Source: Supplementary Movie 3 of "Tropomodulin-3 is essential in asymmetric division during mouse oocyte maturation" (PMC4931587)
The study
The authors test what Tmod3, a protein that caps the pointed (slow-growing) ends of actin filaments, does during meiotic maturation of mouse oocytes. They use dsRNA knockdown and overexpression, and look at the actin mesh in the cytoplasm, spindle position and division.

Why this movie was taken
It is the negative control of a pair; the other movie (Movie 4) shows a Tmod3-knockdown oocyte. Oocytes from ICR mice were injected with cRNA for UtrCH-GFP, a probe that labels filamentous actin, and filmed live in culture. Left: differential interference contrast (DIC). Middle: UtrCH-GFP in grey. Right: apparently the two merged, with UtrCH-GFP in green. Parts of neighbouring oocytes are in view. The printed clock gives minutes after nuclear envelope breakdown (NEBD), from 120 to 670 min; the movie legend gives 10 min per frame. The scale bar length is not stated for the movie (20 µm in the matching figure). DNA is not labelled.

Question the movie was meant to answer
Does the level of filamentous actin in the cytoplasm of a control oocyte change during maturation, and if so, how and when?

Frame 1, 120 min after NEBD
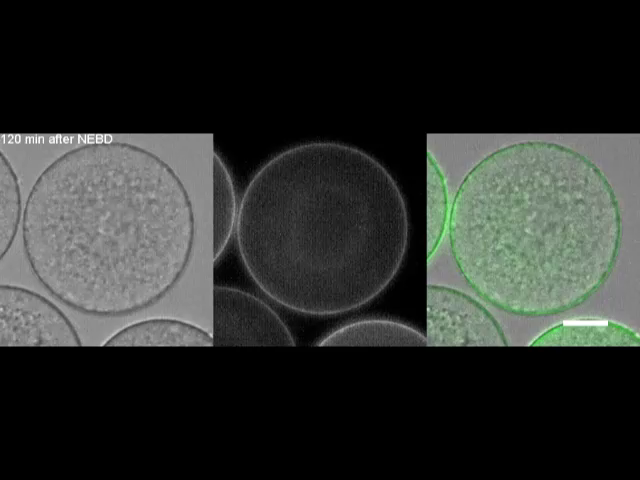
The mouse oocyte has resumed meiosis I and must now divide very unequally, moving its spindle from near the centre to the cortex so that only a small polar body is cast off. Mouse oocytes lack centriole-containing centrosomes and astral microtubules able to reach the cortex, so this move relies on actin. From other work, formin-2 and Spire nucleate a cytoplasmic mesh, partly from Rab11a vesicles, and myosin and the Arp2/3 complex contribute to mesh dynamics and spindle movement. Tmod3, by capping pointed ends, should slow subunit loss there and could help the mesh persist; this control shows how F-actin behaves with Tmod3 present.

At 120 min the oocyte is a round, undivided cell with no germinal vesicle in DIC, as expected after NEBD, and no polar body in view. UtrCH-GFP marks a thin, fairly even cortical actin layer, with no thickened cap to suggest that the spindle has reached the cortex. Inside, the signal is weak, but it already forms a faint ring, roughly 40% of the oocyte's diameter across, around a slightly dimmer centre. A spindle is probably assembling within that zone, although DNA is unlabelled. I cannot resolve filaments, and some of the signal may be unbound probe. Neighbouring oocytes differ in brightness, probably through unequal cRNA dose, so each cell is best compared with itself over time.

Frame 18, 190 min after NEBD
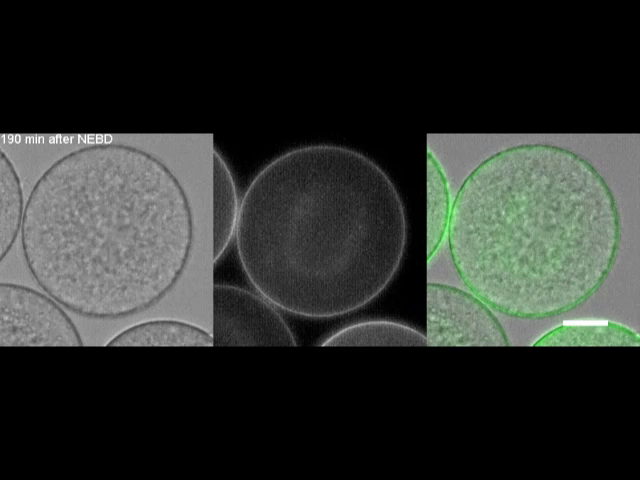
The oocyte appears to be concentrating F-actin around its central spindle region while the cortex stays quiet. UtrCH-GFP strengthens gradually in the faint ring around the dimmer core, and by 190 min the ring is clearer, somewhat narrower and oval. The central half of the oocyte brightens by about a fifth, the outer cytoplasm by just over a tenth, and the cortex hardly at all, so the rise is general but strongest around the centre.

The core is probably the assembling meiosis I spindle and the zone around it, though neither spindle nor DNA is labelled. Other work describes F-actin enriched around the mouse spindle, nucleated by formin-2 on ER-like vesicles that are in turn ringed by mitochondria (PMC6959240). The band could instead partly reflect probe crowded among those organelles, and continued cRNA translation could explain some of the general rise.

The core remains near the centre, and the cortical layer stays thin, with no cap, so there is no sign yet of migration to the cortex.

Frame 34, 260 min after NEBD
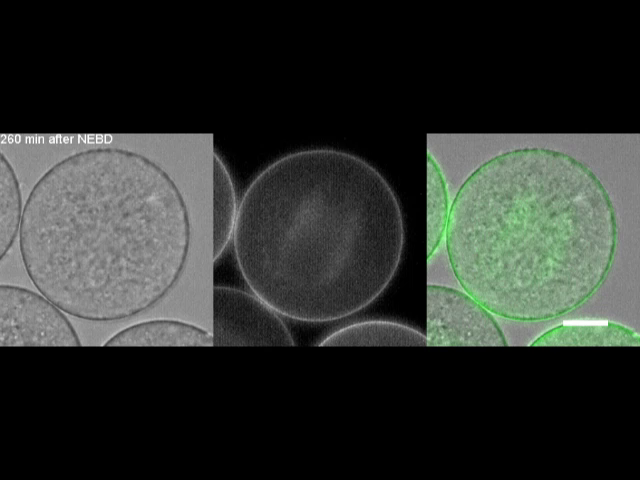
The oocyte is reorganising the F-actin-rich zone around its centre along one axis, as expected if a round mass of microtubules is becoming a bipolar spindle. Between 190 and 260 min, UtrCH-GFP changes gradually from a faint oval band into two brighter, roughly parallel bands flanking a narrower, dim, elongated core. The signal is weaker at the two ends of the core.

The core is probably the meiosis I spindle lying obliquely, with actin and organelles gathered along its sides. In other mouse oocytes, mitochondria and ER also crowd around the spindle, so F-actin enrichment is hard to separate from probe held among them. Because the bands brighten more than the outer cytoplasm, local concentration explains this better than new probe synthesis alone.

The core stays near the centre and the cortex remains thin, with no cap, so migration is still not evident. The brighter rim beside neighbours is best read as adjoining cortices.

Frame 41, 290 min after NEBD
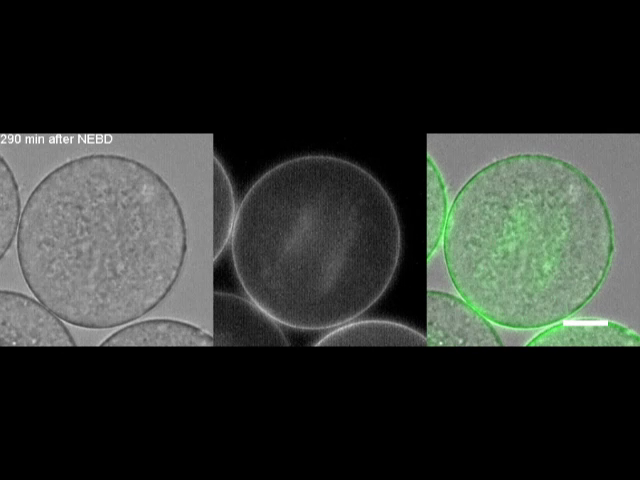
The oocyte appears to be holding an elongated, probably bipolar meiosis I spindle near its centre, while the F-actin-rich zones along its flanks become slightly better defined. From 260 to 290 min, the two UtrCH-GFP bands keep nearly the same oblique axis and separation. The band on the side nearer the left-hand neighbour now extends a little further as a narrow streak, and the dim core stays open at both ends. This fits a spindle that keeps its shape while actin and organelles align along it, though either could carry the extra probe signal.

The whole oocyte shifts slightly against its neighbours and the bands travel with it, so this is not spindle migration. In other mouse oocytes, the spindle also stays central for hours before moving along the actin mesh. The outer cytoplasm changes by only a few per cent over this half hour, but the interior as a whole is now about 30% brighter than at 120 min, so F-actin, probe or both are building up slowly throughout the cell. The cortex has no thickened cap.

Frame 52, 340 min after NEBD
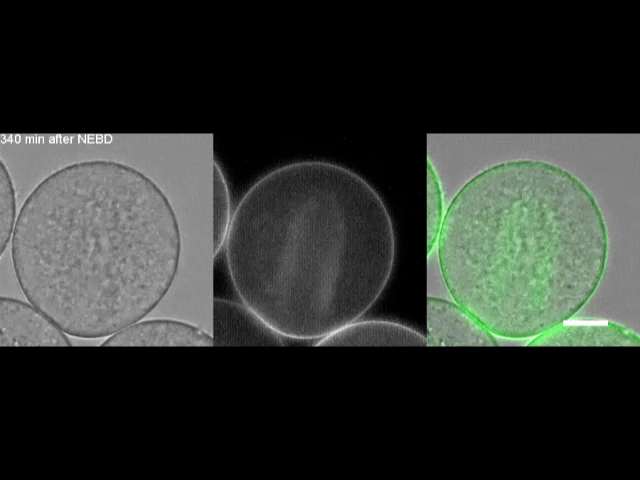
The F-actin-rich flanks of the probable spindle lengthen along its axis, consistent with a bipolar spindle that is still elongating or with actin and organelles aligning beyond its poles. Between 290 and 340 min, the paired UtrCH-GFP bands gradually become longer and more even, and the dim core stays open between them. In DIC, a coarse granular zone stretches along the same axis, so organelles are gathering with the probe and local crowding remains a plausible part of the signal.

The axis also turns, by a little over 10 degrees, toward the contact with the lower neighbours. An interior bright spot and a small surface bump drift in the same rotational direction by a similar amount, so the oocyte is probably rolling, rather than the spindle turning independently.

The lower ends of the bands now lie somewhat closer to the cortex, but the zone extends both ways. That suggests lengthening more than migration, though an early bias toward this side is possible. There is no cortical cap. The interior brightens by only about 5% over this interval, so the earlier slow rise in cytoplasmic signal is levelling off.

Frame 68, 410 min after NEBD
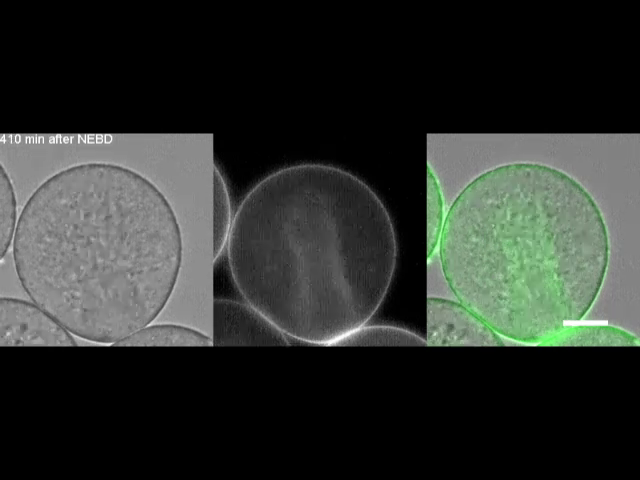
The oocyte is probably now moving its meiosis I spindle along its long axis toward the cortex facing the lower neighbours. From 340 min the UtrCH-GFP flanks advance until, by about 380 min, their lower ends nearly reach that cortex, and they stay there to 410 min with the dim core open toward it. The opposite end looks arched and more closed by 410 min. This asymmetry strengthens the early bias I noted, though trailing actin and organelles could make the zone longer than the spindle itself. The flanks also draw closer together in mid-cell, narrowing the zone by roughly a sixth, which suggests a tighter sheath around its middle.

The axis keeps turning, by about 25 degrees over the interval, so rolling probably continues alongside the migration. In other mouse oocytes, mesh dynamics, myosin and later Arp2/3-driven streaming propel the spindle; none is resolved here.

The bright lower rim adjoins a neighbour, so I cannot call it an actin cap. Cytoplasmic F-actin signal is on a plateau, changing by only a few per cent.

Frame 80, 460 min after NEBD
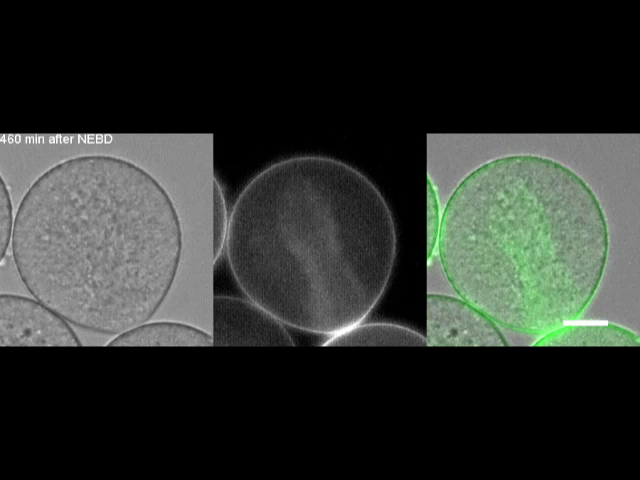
The oocyte appears to hold the leading end of its probable spindle zone against the cortex while the F-actin-rich sheath divides into two parts. Between 410 and 460 min, the UtrCH-GFP flanks gradually converge into a waist between mid-cell and the lower cortex. The flank nearer the left-hand neighbour bends inward and thickens, a rounded dim area remains deeper in the cell at its former width, and the flanks splay apart slightly again near the cortex. One reading is that the spindle now occupies the cortical part, with actin and organelles filling the wider space behind it. A shift of the structure relative to the focal plane could also create this shape.

The whole axis tilts further toward the lower right-hand neighbour, so rolling probably continues.

I see no separate actin cap or polar body. Cytoplasmic F-actin signal stays on its plateau, so the change here is one of arrangement rather than amount.

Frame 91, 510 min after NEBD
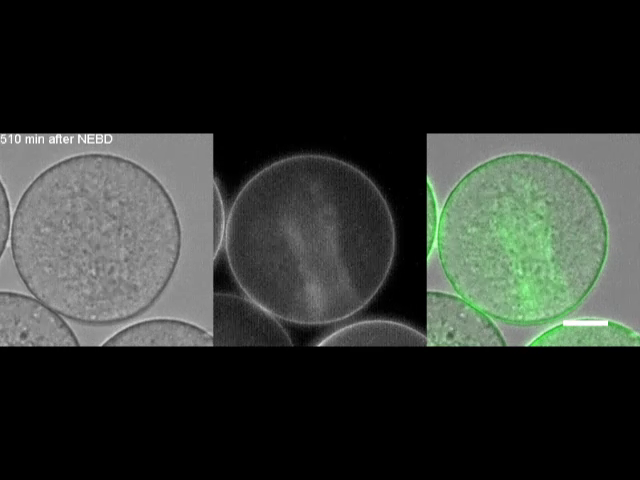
The oocyte keeps its probable spindle zone against the lower cortex without starting a visible division, while cytoplasmic F-actin signal begins to climb again after its plateau. From 460 to 510 min UtrCH-GFP brightens by about a tenth in both the centre and the outer cytoplasm, but not because of one bright structure alone. This could be renewed actin assembly, further probe synthesis or both.

The flanks in the cortical part become more nearly parallel around a dim core, and the flank nearer the left-hand neighbour brightens strongly at its cortical end. The deeper part of the zone stays about a quarter wider, with a bend in that flank still marking the step between them. The two-part shape therefore persists while the oocyte turns slightly, which fits a spindle lodged at the cortex with actin and organelles behind it, though a focal effect remains possible.

Between about 480 and 490 min, the oocyte separates from its lower right-hand neighbour and the flattened side rounds up, probably because cortical tension restores its shape once the contact is lost. The intense rim disappears with the contact, supporting adjoining cortices rather than an actin cap. The freed cortex is thin and uniform, with no polar-body bulge.

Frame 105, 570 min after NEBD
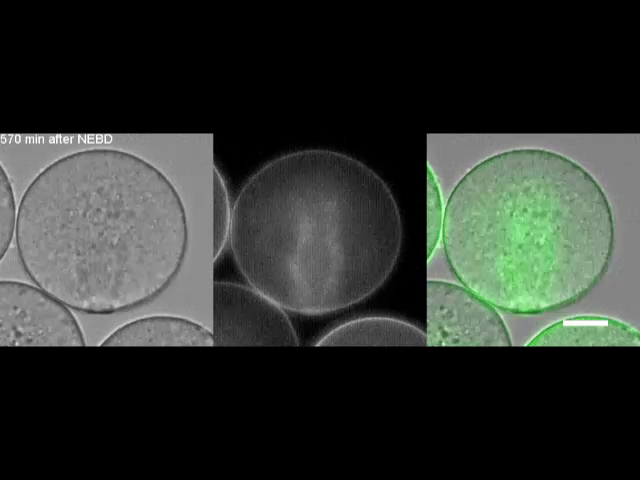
The oocyte is probably entering anaphase I, with its spindle against the lower cortex, although unlabelled DNA leaves this unproven. From 510 to 560 min it stays round, while the UtrCH-GFP flanks tighten into a more pronounced waist and brighten beside that cortex.

Within the last 10 min, several things change together. The flanks become a barrel around a dim core, DIC shows lengthwise streaks where spindle fibres could lie, and the oocyte shortens by about 4% along this axis. Cytoplasmic signal steps up, by about 13% in the centre and 5-10% at the sides, to its highest level so far. At the same time the rim away from the spindle loses about a quarter to a third of its signal, while the cortex at the barrel's end thickens and the neighbours' rims do not change.

In other mouse oocytes, falling Cdk1 activity triggers a steep, transient, formin-dependent burst of cytoplasmic F-actin at anaphase onset, which pushes the spindle into the cortex (PMC6168559). The step here fits that. The thinning rim suggests that actin is also being remodelled around the whole cortex, though a tilt or focal shift of this oocyte could exaggerate it. There is no polar body or furrow yet.

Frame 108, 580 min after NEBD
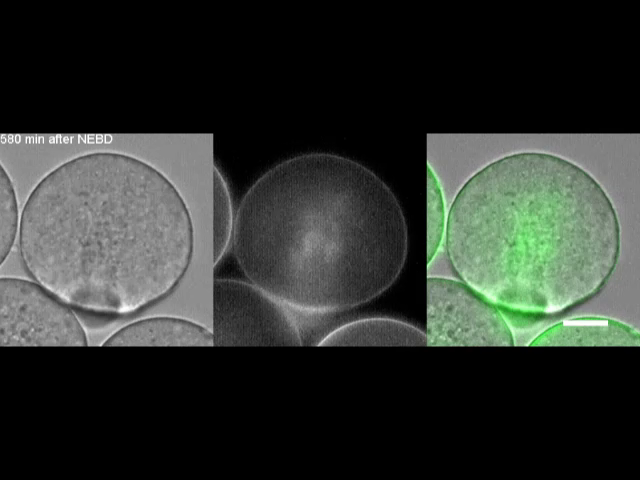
The oocyte now appears to be starting polar body extrusion at the lower cortex, which supports my tentative reading of anaphase I. In a single 10-min step, the thickened F-actin zone there becomes a broad, flattened arc about a third brighter than before. Blurred UtrCH-GFP signal fills the previously dark gap between it and the lower neighbours, with a matching shadow in DIC. This is probably a polar body emerging partly above or below the focal plane; I see no complete furrow.

Just inside this cortex, DIC shows a smooth, granule-poor dome, probably where the spindle excludes organelles, though the overlying bulge could contribute. The barrel collapses into two diffuse patches deeper in the cell, leaving a dimmer zone toward the cortex. F-actin and organelles may be withdrawing from the division site, but a focal shift could exaggerate this.

The centre stays close to its high level, but the outer cytoplasm dims by roughly a tenth at the sides and the free rim stays thin. The cytoplasmic F-actin burst therefore seems already to be at or just past its peak.

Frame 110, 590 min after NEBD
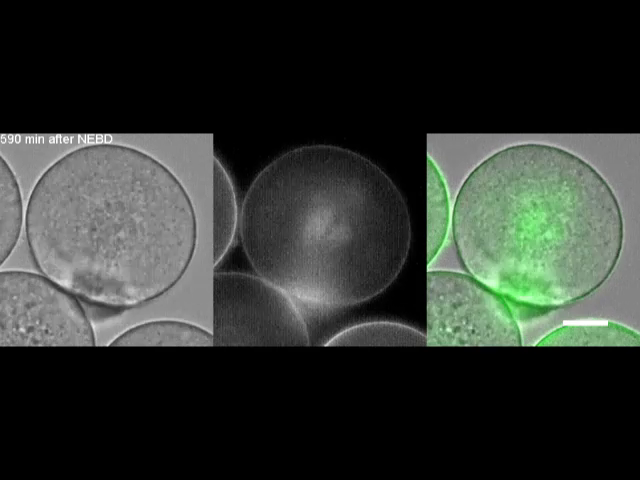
The oocyte is probably continuing polar body extrusion, with F-actin concentrating where the small cell is being separated. In this 10-min step, the smooth cortical arc becomes a shorter, thicker UtrCH-GFP patch whose blurred inner edge reaches into the cytoplasm. This could be a contractile ring seen obliquely, or polar body cortex overlapping the oocyte. The adjoining neighbour's rim adds to the brightness on one side.

In DIC, the granule-poor dome remains beside this patch and a faint wedge persists outside it, supporting a bulge partly out of focus; I still see no closed furrow. The oocyte also shifts away from the lower neighbours, perhaps because the bulge pushes against them, although drift is possible.

The deeper F-actin-rich patches draw together and move inward somewhat more than the cell shifts, which favours withdrawal from the division site. Meanwhile the outer cytoplasm dims by another tenth or so and the free rim thins further. F-actin is thus gathering at the division site while falling over the rest of the oocyte.

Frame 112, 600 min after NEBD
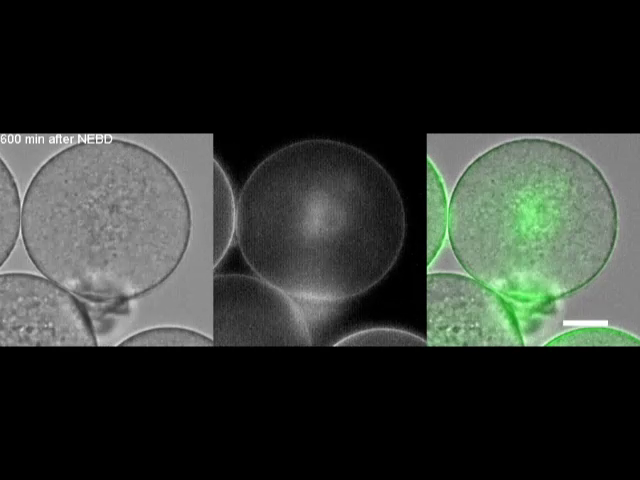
The oocyte is now visibly extruding its first polar body, which confirms that the bulge I inferred at 580 and 590 min was real. Over this 10-min step, the faint wedge in DIC becomes a distinct, irregular, lobed protrusion between the oocyte and its lower neighbours. UtrCH-GFP fills more of the same gap as a soft haze, so the protrusion probably carries F-actin but lies largely out of focus.

At its base, the thick F-actin patch becomes a flatter, sharper band across the boundary with the oocyte. This is probably the contractile ring or the closing cortex seen from the side, where actomyosin would pinch the cells apart; I cannot tell whether the connection is closed.

The deeper F-actin-rich patches merge into one compact zone and move farther inward than the cell itself shifts, supporting withdrawal of actin and organelles from the division site. The interior as a whole loses about a tenth of its signal in this step, so the cytoplasmic rise seen at anaphase onset is subsiding, as expected if it was a transient burst of assembly.

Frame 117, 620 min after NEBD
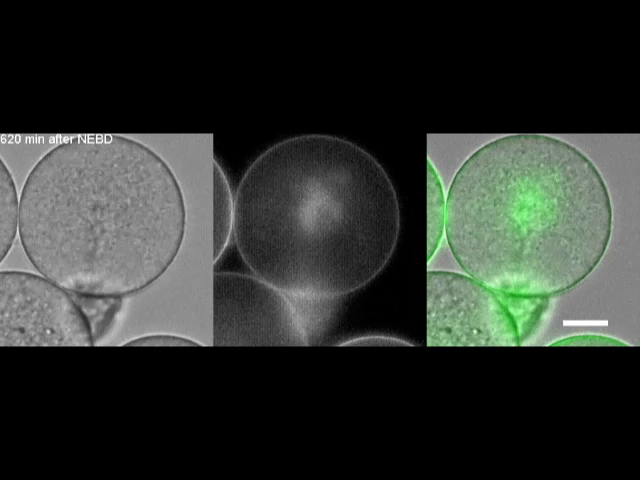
The oocyte is giving its first polar body a definite shape, while the F-actin band at their boundary loses some of its sharpness. Between 600 and 620 min, DIC shows the lobed protrusion becoming smoother-edged by 610 min, then a compact wedge between the oocyte and its neighbours. The UtrCH-GFP haze fills it more evenly, fitting a small cell with its own F-actin, still partly out of focus.

At its base, the band dims by only about a tenth and broadens. A contractile ring that is starting to loosen could do this, but a small focal shift would blur it in the same way, so this does not show that the ring has finished its work, and closure remains unproven. The lower right-hand neighbour moves away, perhaps because the polar body wedges the cells apart, although drift is possible.

Deeper in the oocyte, the F-actin-rich zone persists as a patchy mass. At 620 min, a faint granular streak in DIC runs from it toward the polar body, possibly organelles along spindle remnants. The outer cytoplasm holds steady after its fall, and the free rim recovers a little, so the cell-wide loss of signal has slowed.

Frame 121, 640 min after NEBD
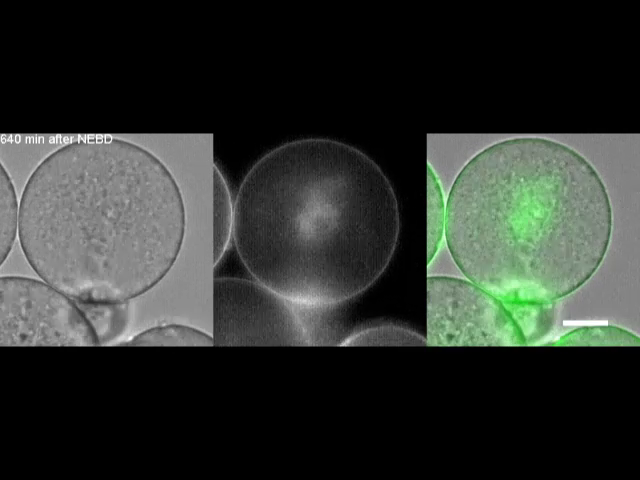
The oocyte is strengthening F-actin at its boundary with the polar body. UtrCH-GFP sharpens into a band there by 630 min, then thickens and brightens by 640 min to about a quarter above its 620-min level, with a haze reaching into the adjacent cytoplasm. This could be late constriction, or a new actin cap: in other mouse oocytes, chromosomes retained beneath the cortex induce an Arp2/3-dependent cap as the meiosis II spindle forms. Refocusing of the overlapping polar body membrane could also contribute, and DNA is not visible to decide.

The polar body changes from a wedge to a blunter, rounder cell, probably as its own cortical tension shapes it. The lower right-hand neighbour drifts back, weakening the idea that the polar body wedged it away.

Deeper in the oocyte, the F-actin-rich mass stays put and becomes a loose ring with a dimmer core, while granules taper from it toward the division site. The outer cytoplasm dims by roughly another tenth, so F-actin enrichment is confined to the mass and the division site.

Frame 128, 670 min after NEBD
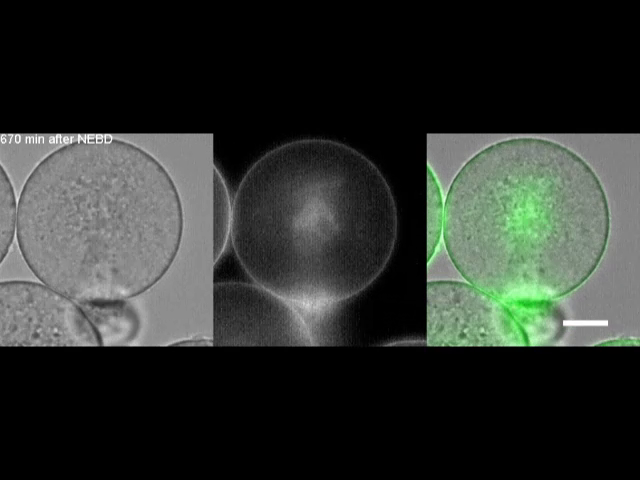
The oocyte now keeps a persistent, rounded first polar body, consistent with meiosis I ending and metaphase II arrest approaching, although without labelled DNA I cannot confirm either. Between 640 and 670 min, DIC shows the polar body rounding and gaining a clearer edge, probably under its own cortical tension.

At its base, the UtrCH-GFP band is brightest and sharpest near 650 min, then broadens into a softer patch spanning both sides of the boundary. Sustained enrichment favours an actin cap over retained chromosomes, but late ring remnants or overlapping polar body cortex remain possible. The lower right-hand neighbour moves farther off, so its drift in both directions looks passive.

Deeper in the oocyte, the F-actin-rich mass loosens, spreading over nearly a fifth more area as it dims slightly, and a faint column still links it to the division site. The outer cytoplasm has fallen to roughly two-thirds of its 570-min level, about where it stood at 120 min, and the free rim is about a quarter below its start. The central cytoplasm remains well above its start. This control therefore shows both a change in amount, with a rise to anaphase followed by a fall, and a redistribution of F-actin to the central mass and division site.

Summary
The mouse oocyte divides unequally by moving its meiosis I spindle to the cortex, using a cytoplasmic actin mesh that, from other work, is built by formin-2 and Spire. Tmod3 would stabilise filaments by capping pointed ends. At 120 min, UtrCH-GFP marks a thin cortex and a faint central ring. From 190 to 340 min, the ring narrows into two lengthening flanks beside a dim core, probably around the spindle. The flanks nearly reach the lower cortex by about 380 min and stay there until about 560 min, consistent with migration, though DNA is unlabelled. At 570 min the flanks form a barrel, the cell shortens slightly, cytoplasmic signal steps up and the free rim dims, probably marking anaphase onset. A polar body begins emerging at about 580 min and is clear by 600 min, while the central F-actin-rich mass withdraws inward. Signal over the rest of the oocyte then falls, and the boundary with the polar body stays enriched to 670 min.

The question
Yes, cytoplasmic UtrCH-GFP changes, in phases. The interior rises by about 40% from 120 to 340 min, strongest around the centre, and stays on a plateau to about 470 min. It climbs again to 60% above its start at 560 min and steps to about 75% above at 570 min. By 670 min it has fallen back to about 35% above, with the central mass still bright but the outer cytoplasm near its starting level. The slow rise with a brief peak at anaphase matches the biphasic, formin-dependent F-actin increase reported in other mouse oocytes (PMC6168559). Neighbouring rims stay steady across the peak, so lamp changes do not explain it. Probe synthesis probably adds to the slow rise but not to the late fall; organelle crowding and focal shifts could contribute throughout. The companion knockdown oocyte also brightens slowly, but with no such peak or fall and no polar body in view. Its display differs, so absolute levels cannot be compared. One oocyte of each kind cannot establish Tmod3's role.

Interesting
1. The F-actin-rich flanks extend across much of the oocyte by 340-510 min, probably farther than the spindle itself. From about 460 min the zone has a narrower cortical part and a wider deep part, perhaps a spindle at the cortex with organelles that carry actin trailing behind. The pattern is clear, its identity uncertain. Co-imaging tubulin, DNA, mitochondria and ER, with GFP alone for crowding, would separate these.

2. At 570 min the cytoplasm brightens just as the free rim loses about a quarter to a third of its signal, and the rim does not fully recover. Actin or probe could be moving from rim to cytoplasm, or a formin-driven burst could coincide with cortical remodelling. I am fairly sure of the cytoplasmic step, less of the rim, which a focal shift could dim. Z-stacks with a membrane marker and a formin inhibitor would test this.

3. The central mass moves inward as the polar body emerges (580-600 min). The oocyte may be keeping organelles out of the polar body, perhaps by cytoplasmic streaming. I am fairly sure of the movement, less of its cause. Tracking mitochondria in 3D with Arp2/3 or myosin inhibited would test it.

